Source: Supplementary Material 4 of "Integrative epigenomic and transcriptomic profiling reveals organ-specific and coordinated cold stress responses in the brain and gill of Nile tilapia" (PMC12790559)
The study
The authors compare gene expression and chromatin accessibility in the brain and gill of Nile tilapia kept at 28 °C or cooled to 10 °C. As a side experiment, they test the tilapia ion channel gene trpv1 in cultured human cells.

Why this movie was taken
It belongs to the calcium imaging test of tilapia trpv1. HEK293T cells stably expressing the calcium sensor GCaMP6s (green, brighter when intracellular calcium rises) were transfected with either a negative control plasmid or tilapia trpv1, and imaged two days later at 10 °C on a widefield-type Zeiss Axio Observer Z1. The file does not say which of the two plasmids these cells carry. The videos are cited for baseline activity; 0.5 µM capsaicin, a TRPV1 agonist, was also used in the experiment, but whether and when it is added in this file is not stated. Single panel, 60 frames; images were taken every 5 s (about 5 min if every image is kept). No clock or scale bar is printed.

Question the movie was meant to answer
Does intracellular calcium change over time in these cells, and if so in which cells, when and how?

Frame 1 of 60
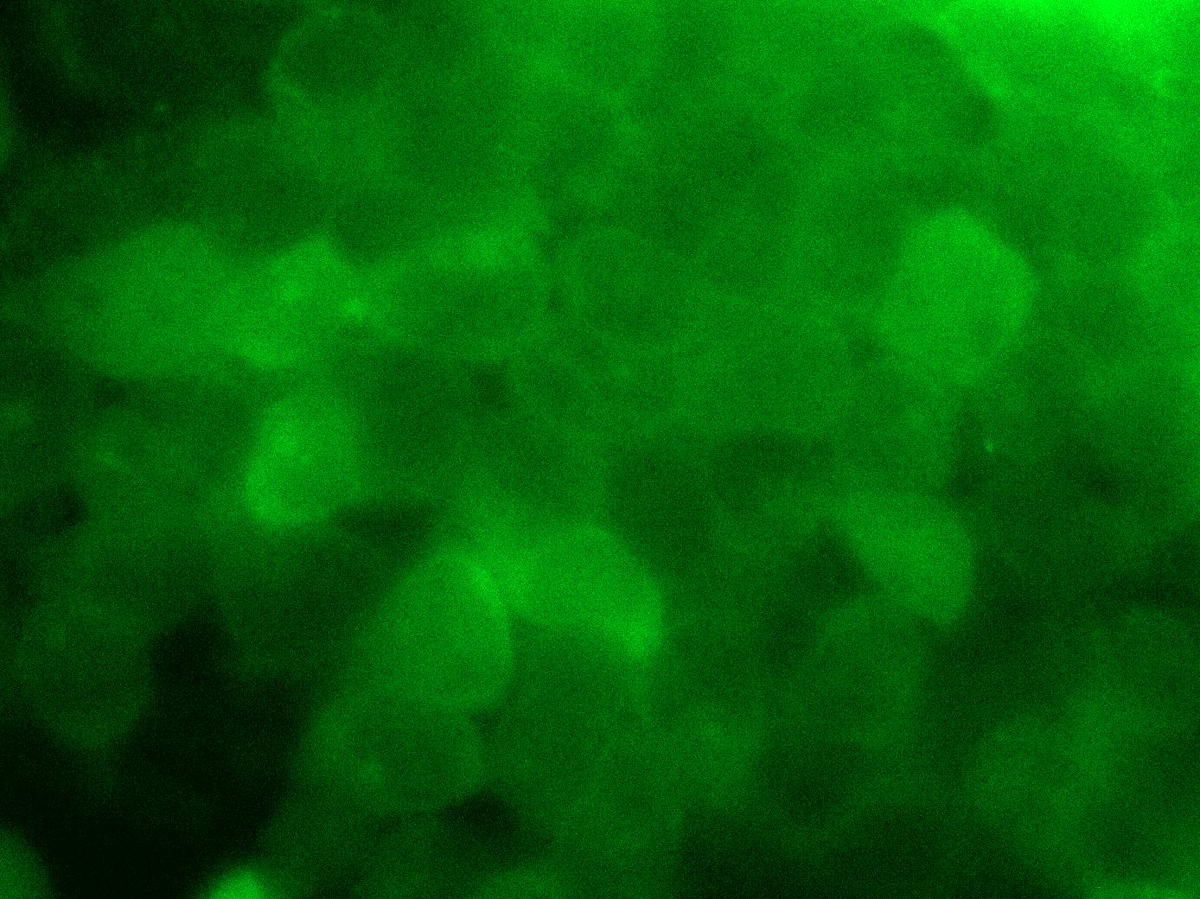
These are HEK293T cells packed into a crowded, partly overlapping layer, each carrying GCaMP6s, a calmodulin-based sensor that fluoresces more strongly when calcium binds it. Cells normally hold cytosolic calcium near 100 nM, thousands of times below the level outside, because pumps in the plasma membrane and endoplasmic reticulum keep removing what leaks in. An open calcium-permeable channel would disturb that balance. In mammals, TRPV1 is such a cation channel, opened by heat, acid and capsaicin; the experiment asks whether the tilapia version passes calcium at 10 °C. Cold also slows pumps and may alter membranes, so a rise would not by itself prove TRPV1 activity, especially as the plasmid here is unknown.

At the start, most cells give a dim to moderate signal, while a scattered minority are clearly brighter, including a few rounded cells and a touching pair near a cell-free gap. Those cells may hold more calcium, but they may simply contain more sensor or be thicker; one frame cannot separate these. Some cells have a dimmer interior and brighter rim, probably a nucleus largely excluding the sensor. Out-of-focus light from overlapping cells blurs single-cell levels, so each cell's own change over time will be the useful evidence.

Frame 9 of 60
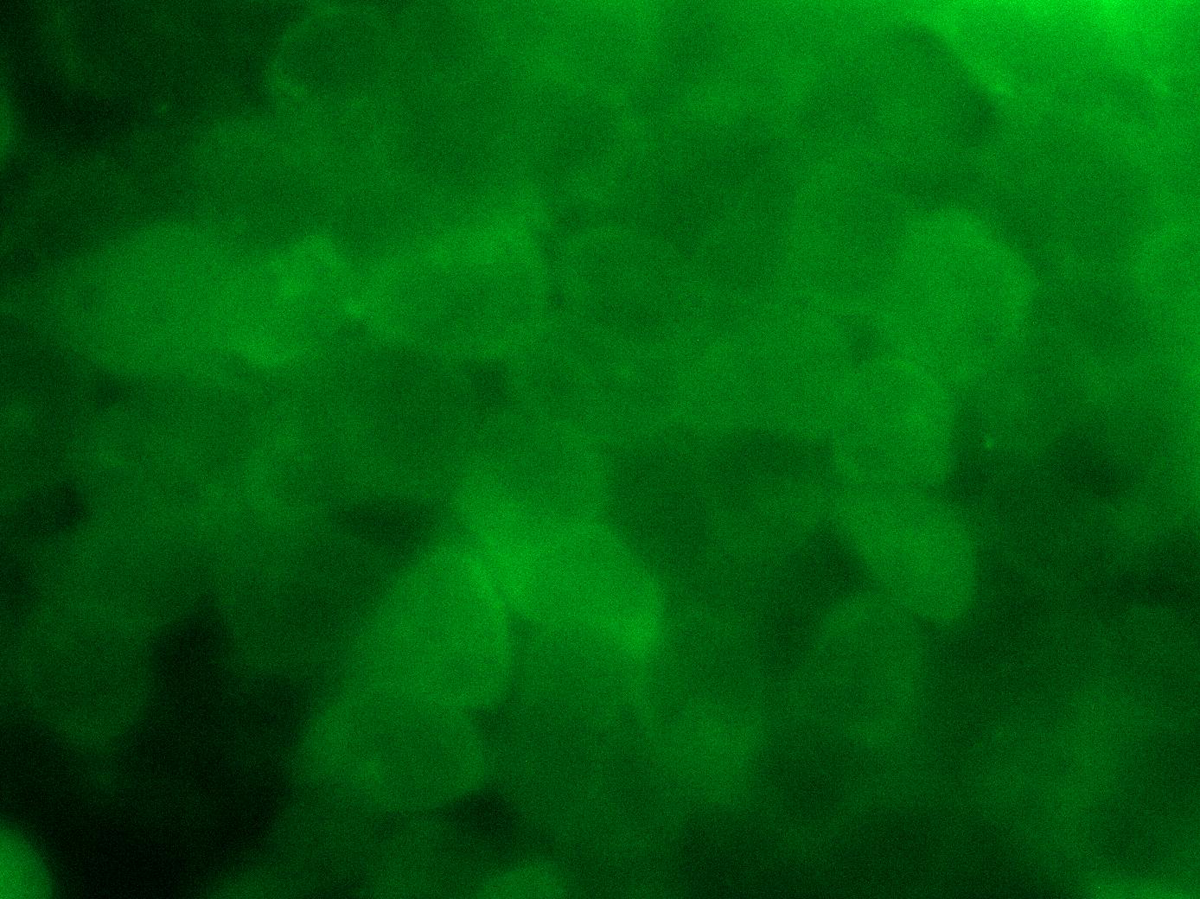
Individual cells are changing calcium independently, some clearing it while others gain it. The bright, rounded cell left of the touching pair dims steadily over about 40 s, until only a faint edge separates it from its neighbours, and a small bright cell beside the cell-free gap fades just as steadily to less than half its starting signal. The touching pair stays fairly bright and most outlines do not move, so bleaching or a focus shift does not explain these losses. The two fading cells were probably ending calcium rises that began before recording, so sensor amount or thickness alone did not make them bright. Pumps probably removed the calcium; cold pumps and GCaMP6s's slow calcium release could prolong the decline.

Meanwhile, a cell just below the bright right-hand cell rises by about a tenth by 15 s and about a fifth by 40 s, with its neighbours little changed. A cell above the touching pair and one at the lower-left corner also gain slowly. Such scattered timing fits spontaneous store release or intermittent entry better than a uniform response to an added agonist, but it cannot identify TRPV1.

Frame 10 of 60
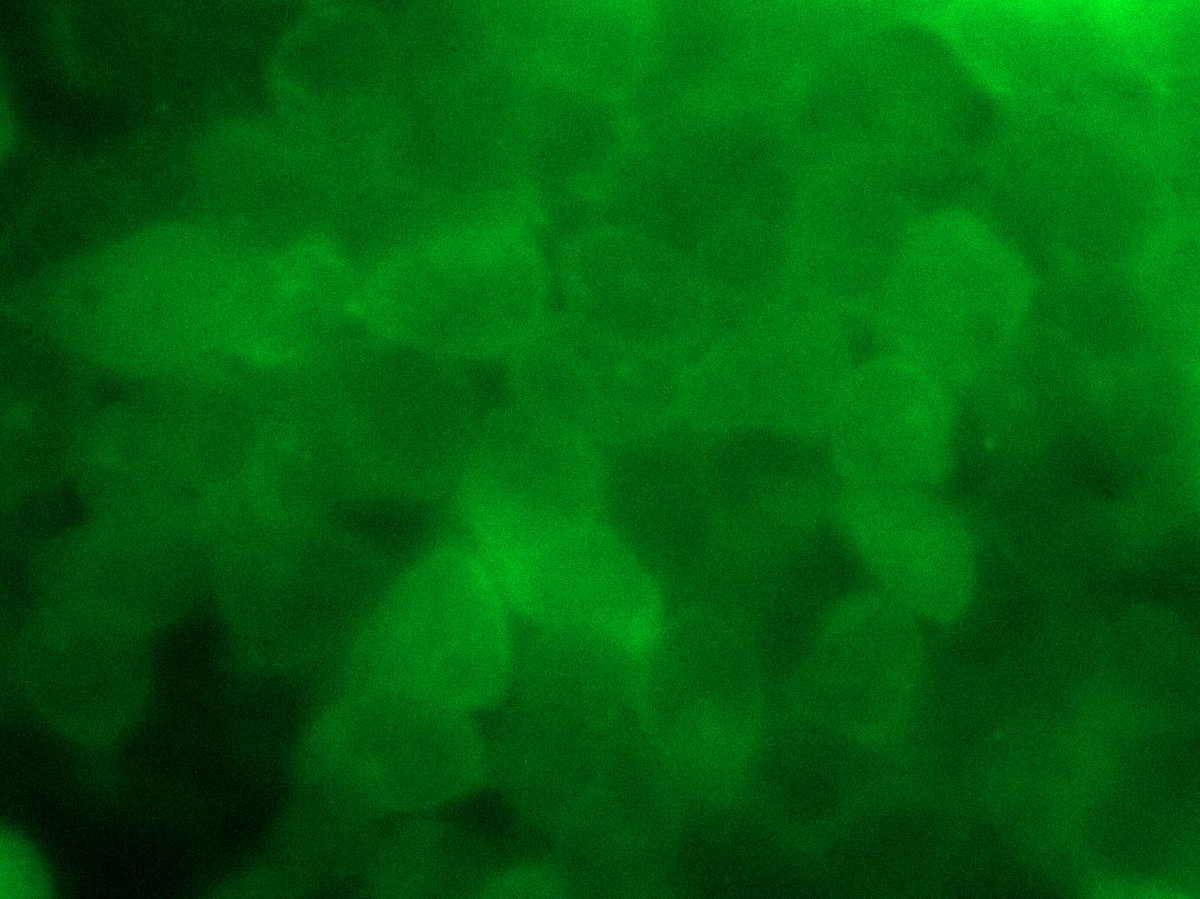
No cell clearly starts or ends a calcium rise in this roughly 5 s step. The touching pair stays brighter than most neighbours, and no wave passes from these cells into the ones they touch, so cytosolic calcium is probably near steady, with leak and entry balanced by pumping. A brightening of about 4% is shared in proportion by almost the whole field, dim and bright cells alike, and no cell stands out from it. A small change in illumination or display explains that better than calcium entering every cell together.

The cell below the bright right-hand cell keeps the extra signal it gained earlier, as a modest, sustained calcium rise would. The rounded cell left of the pair also stays dim, so its calcium probably remains cleared. So far, nothing here resembles a population-wide agonist response, though this brief quiet interval cannot tell whether TRPV1 is present or open.

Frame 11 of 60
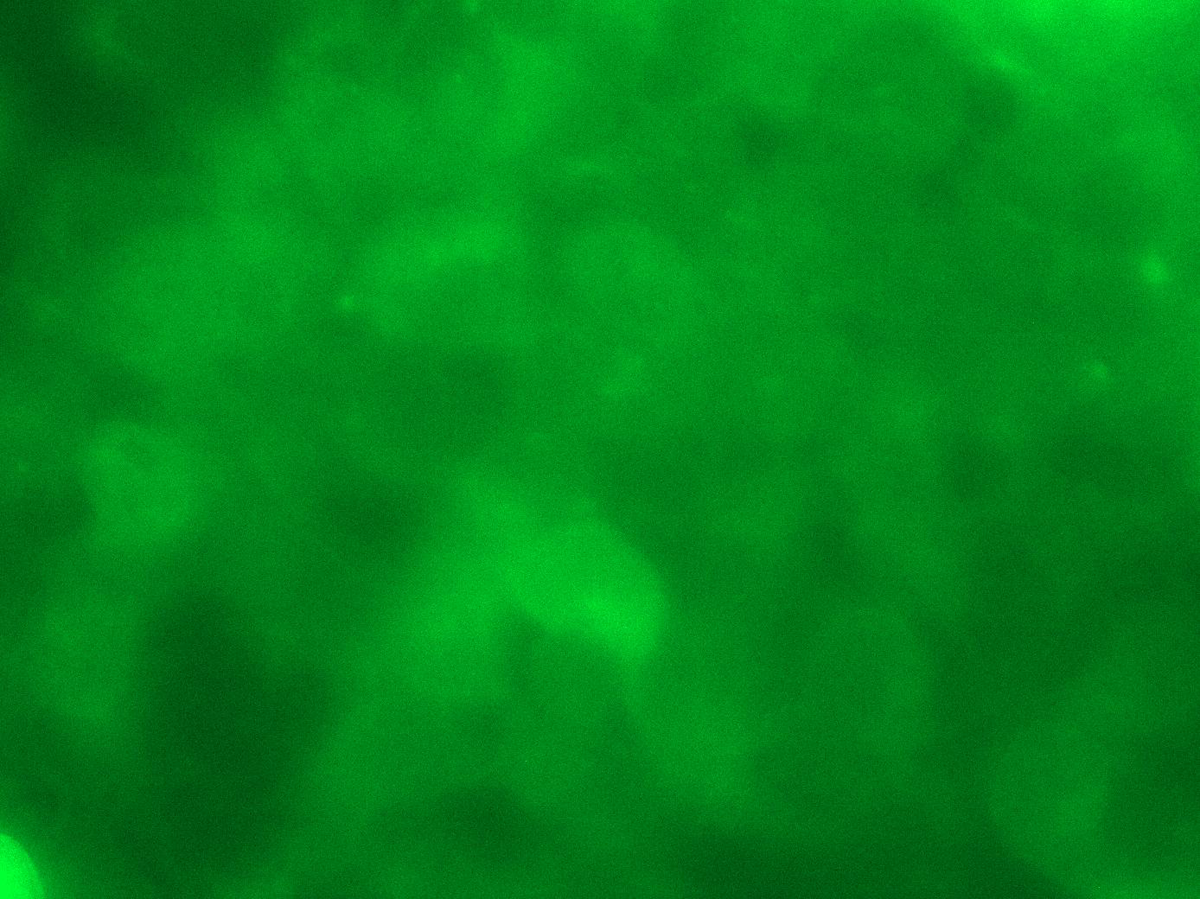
Cytosolic calcium cannot be read cell by cell across this step, because the focal plane has jumped to another level of the crowded, overlapping HEK293T layer. Cells right of the touching pair lose their outlines within about 5 s, while a ring-like cell at the left edge and a rounded cell at lower right become distinct. The left member of the pair blurs into its surroundings, which need not mean that it cleared its calcium; the right member still stands out, so it probably keeps a relatively high signal.

The signal also lifts broadly, even in the cell-free gap, where there is no cytoplasm to gain calcium. Image grain at equal brightness falls by about half in the same step, so display or camera settings probably changed as well. Brightness before and after this moment therefore cannot be compared as calcium, although a real rise in many cells is not excluded. Adding solution, perhaps capsaicin, could jolt the focus here, but that is a guess. Calcium entry would have to show as rises in single cells once focus and brightness have settled.

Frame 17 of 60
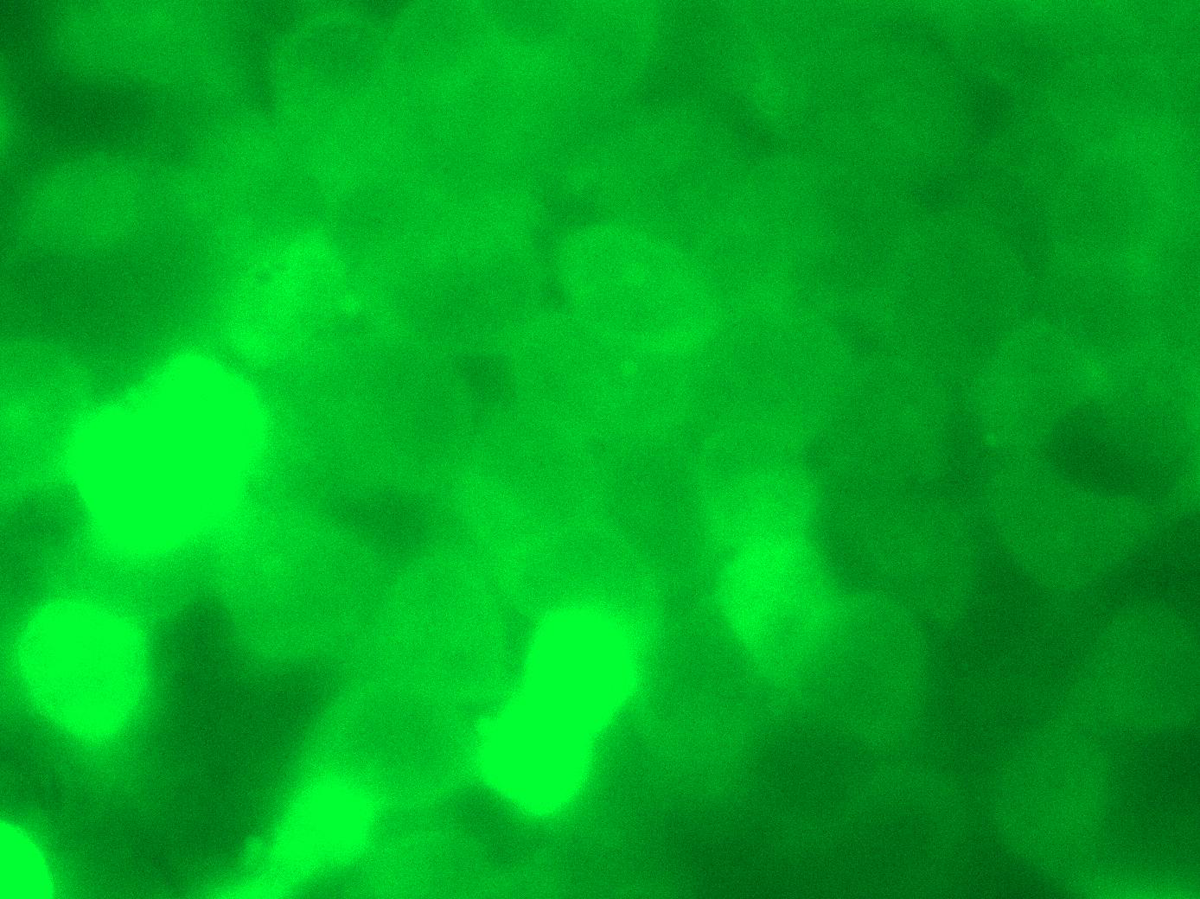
A subset of cells is now flooding its cytosol with calcium, one after another, while most neighbours change little. The jolted focus first settles at its new level over about 15 s; as it does, an upper-left cell gives a small rise, eases, and rises again more strongly 15 s later. Then a rounded cell below the earlier touching pair and an elongated cell to its left light up within one 5 s step. The ring-like cell at the left edge and a cell right of the pair follow 5 s later; next come the cell below the ring-like one and cells touching two earlier responders. Neighbours' outlines hold steady, so focus cannot explain these flares. Most bright responders stay lit and several saturate the image, hiding peak calcium.

Such fast, patchy recruitment fits a channel expressed unevenly after transfection, perhaps opened by agonist added at the jolt. ATP released by disturbed cells could instead trigger store release through the P2Y receptors HEK cells carry. Adjacent responders hint at local signalling, but no continuous wave crosses the layer. The fainter general brightening may include stray light from responders.

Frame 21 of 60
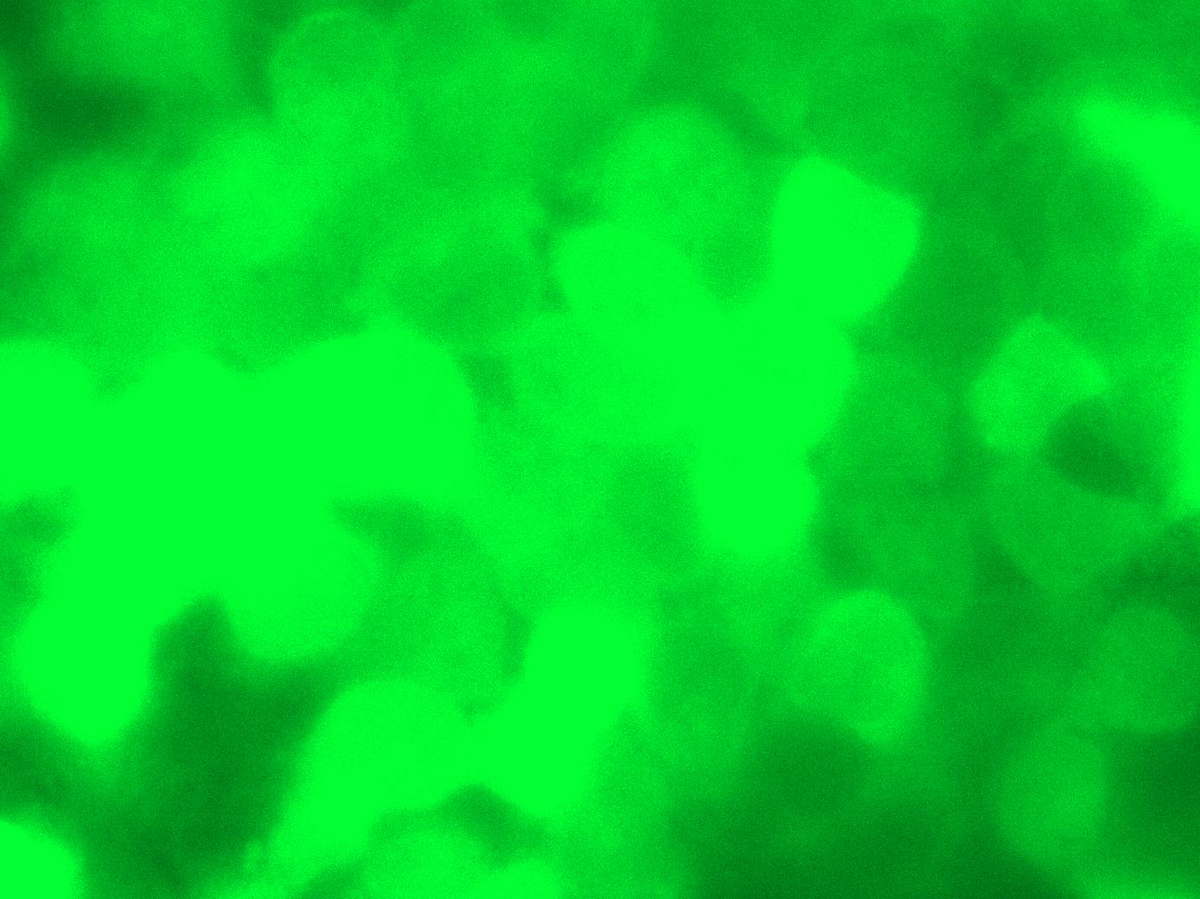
Calcium is now rising in many more HEK293T cells, and the rise spreads outward from early responders while also starting at separate sites. Next to the saturated group at the left, a cell to its right floods first, then one below, then those at the left edge and upper right. Far from them, an oval cell in the upper centre brightens, and its neighbours follow over 10 to 15 s, one of them climbing to saturation within about 10 s. An elongated cell near the upper-right border floods within a single 5 s step, well away from any saturated cell. Sharp outlines on new responders argue against glare alone.

A cell beside the small right-hand gap first brightens sharply at one point on its edge, then throughout 5 s later, as if calcium entered or was released locally and spread. Two earlier responders dip slightly within 5–10 s but stay above their starting level, so not every response keeps climbing.

Neighbour-to-neighbour order strengthens the case for released ATP or gap-junction signalling; HEK293 cells carry Cx43 and Cx45 (PMC11346430). Uneven channel expression with an added agonist remains possible, and lower-right cells still respond weakly.

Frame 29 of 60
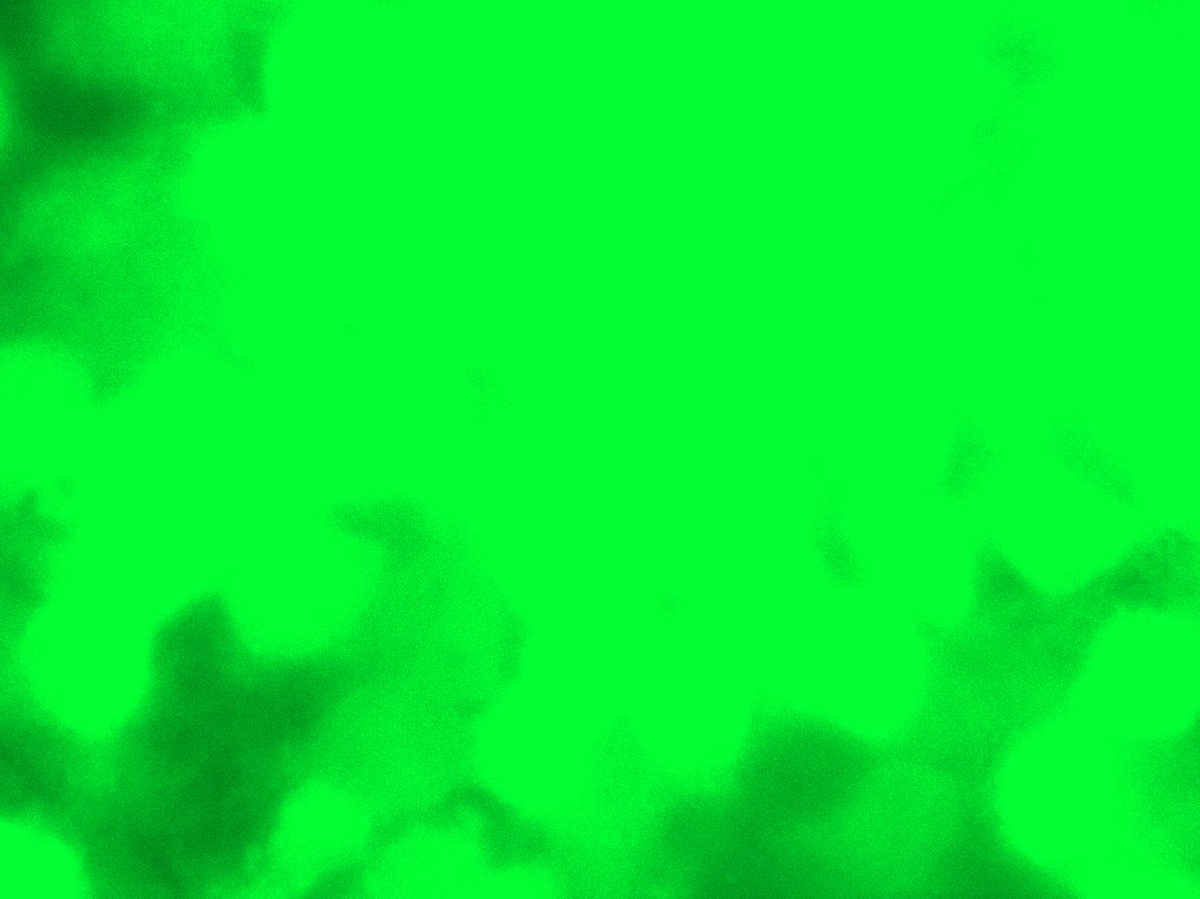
Most HEK293T cells now hold high calcium: recruitment sweeps through the former low responders in about 20 s, then levels off. Near the small right-hand gap, a rounded cell and a dim cell farther right saturate within 5 s; the latter's lower neighbour follows within another 10 s, as do cells bordering the gap. These cells were late rather than unresponsive, as the last note might suggest. The far-right cell fires without a visibly saturated neighbour touching it, which favours a bath agonist or diffusing ATP over gap junctions alone.

Saturation persists for the remaining 20 s or so, probably because entry or release outpaces cold-slowed removal, though clipping hides partial declines and GCaMP6s lags them. Glare also fills gaps between cells. Yet a large early responder at lower left fades while neighbours stay bright, suggesting recovery or sensor loss, and some upper-left cells never saturate. Such wide recruitment needs either widespread channel expression or signalling beyond channel-bearing cells; neither identifies the plasmid.

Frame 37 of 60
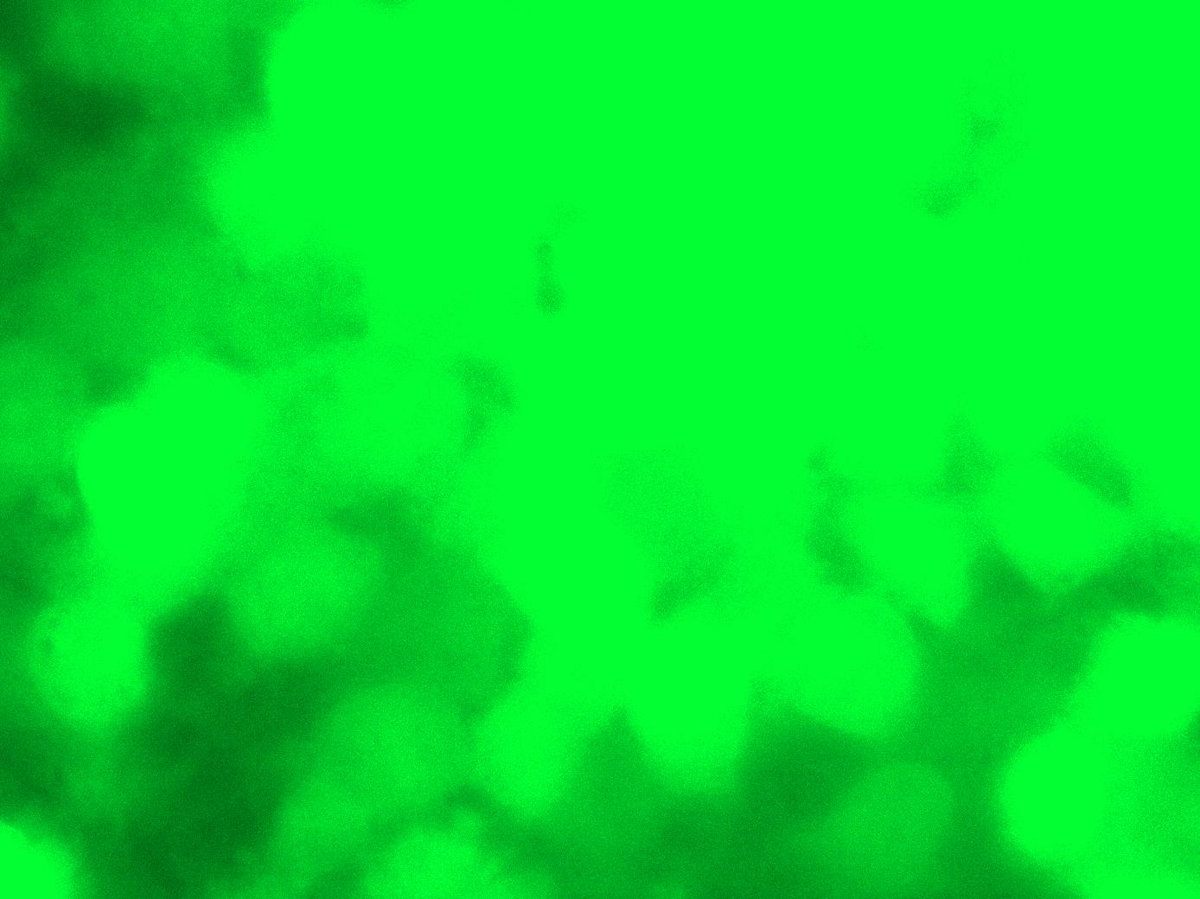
Calcium removal is beginning to win in part of the layer, chiefly in the left and lower-left cells, where some of the earliest flooding occurred. A rounded cell in the lower-left group drops below saturation within about 15 s and keeps dimming, as does a small cell near the bottom. The left-edge cell holds until about 25 s, then fades, and a cell to the right of the still-saturated left responder follows by the end. That responder stays bright with a firm outline, so uniform bleaching cannot explain its neighbours' decline. Most upper-centre and right-hand cells remain saturated, although clipping may hide falls there.

Recovery is not one-way: the large lower-left responder that had been fading brightens again over about 15 s before it resumes dimming, as if entry or store release briefly returned.

The slow recovery fits pumps clearing calcium as entry or release weakens. Emptying stores or desensitised P2Y receptors could cause this, but so could calcium-dependent desensitisation, known in mammalian TRPV1. In the last 5 s every unclipped area dims together, gaps included, which points to illumination or focus rather than clearance.

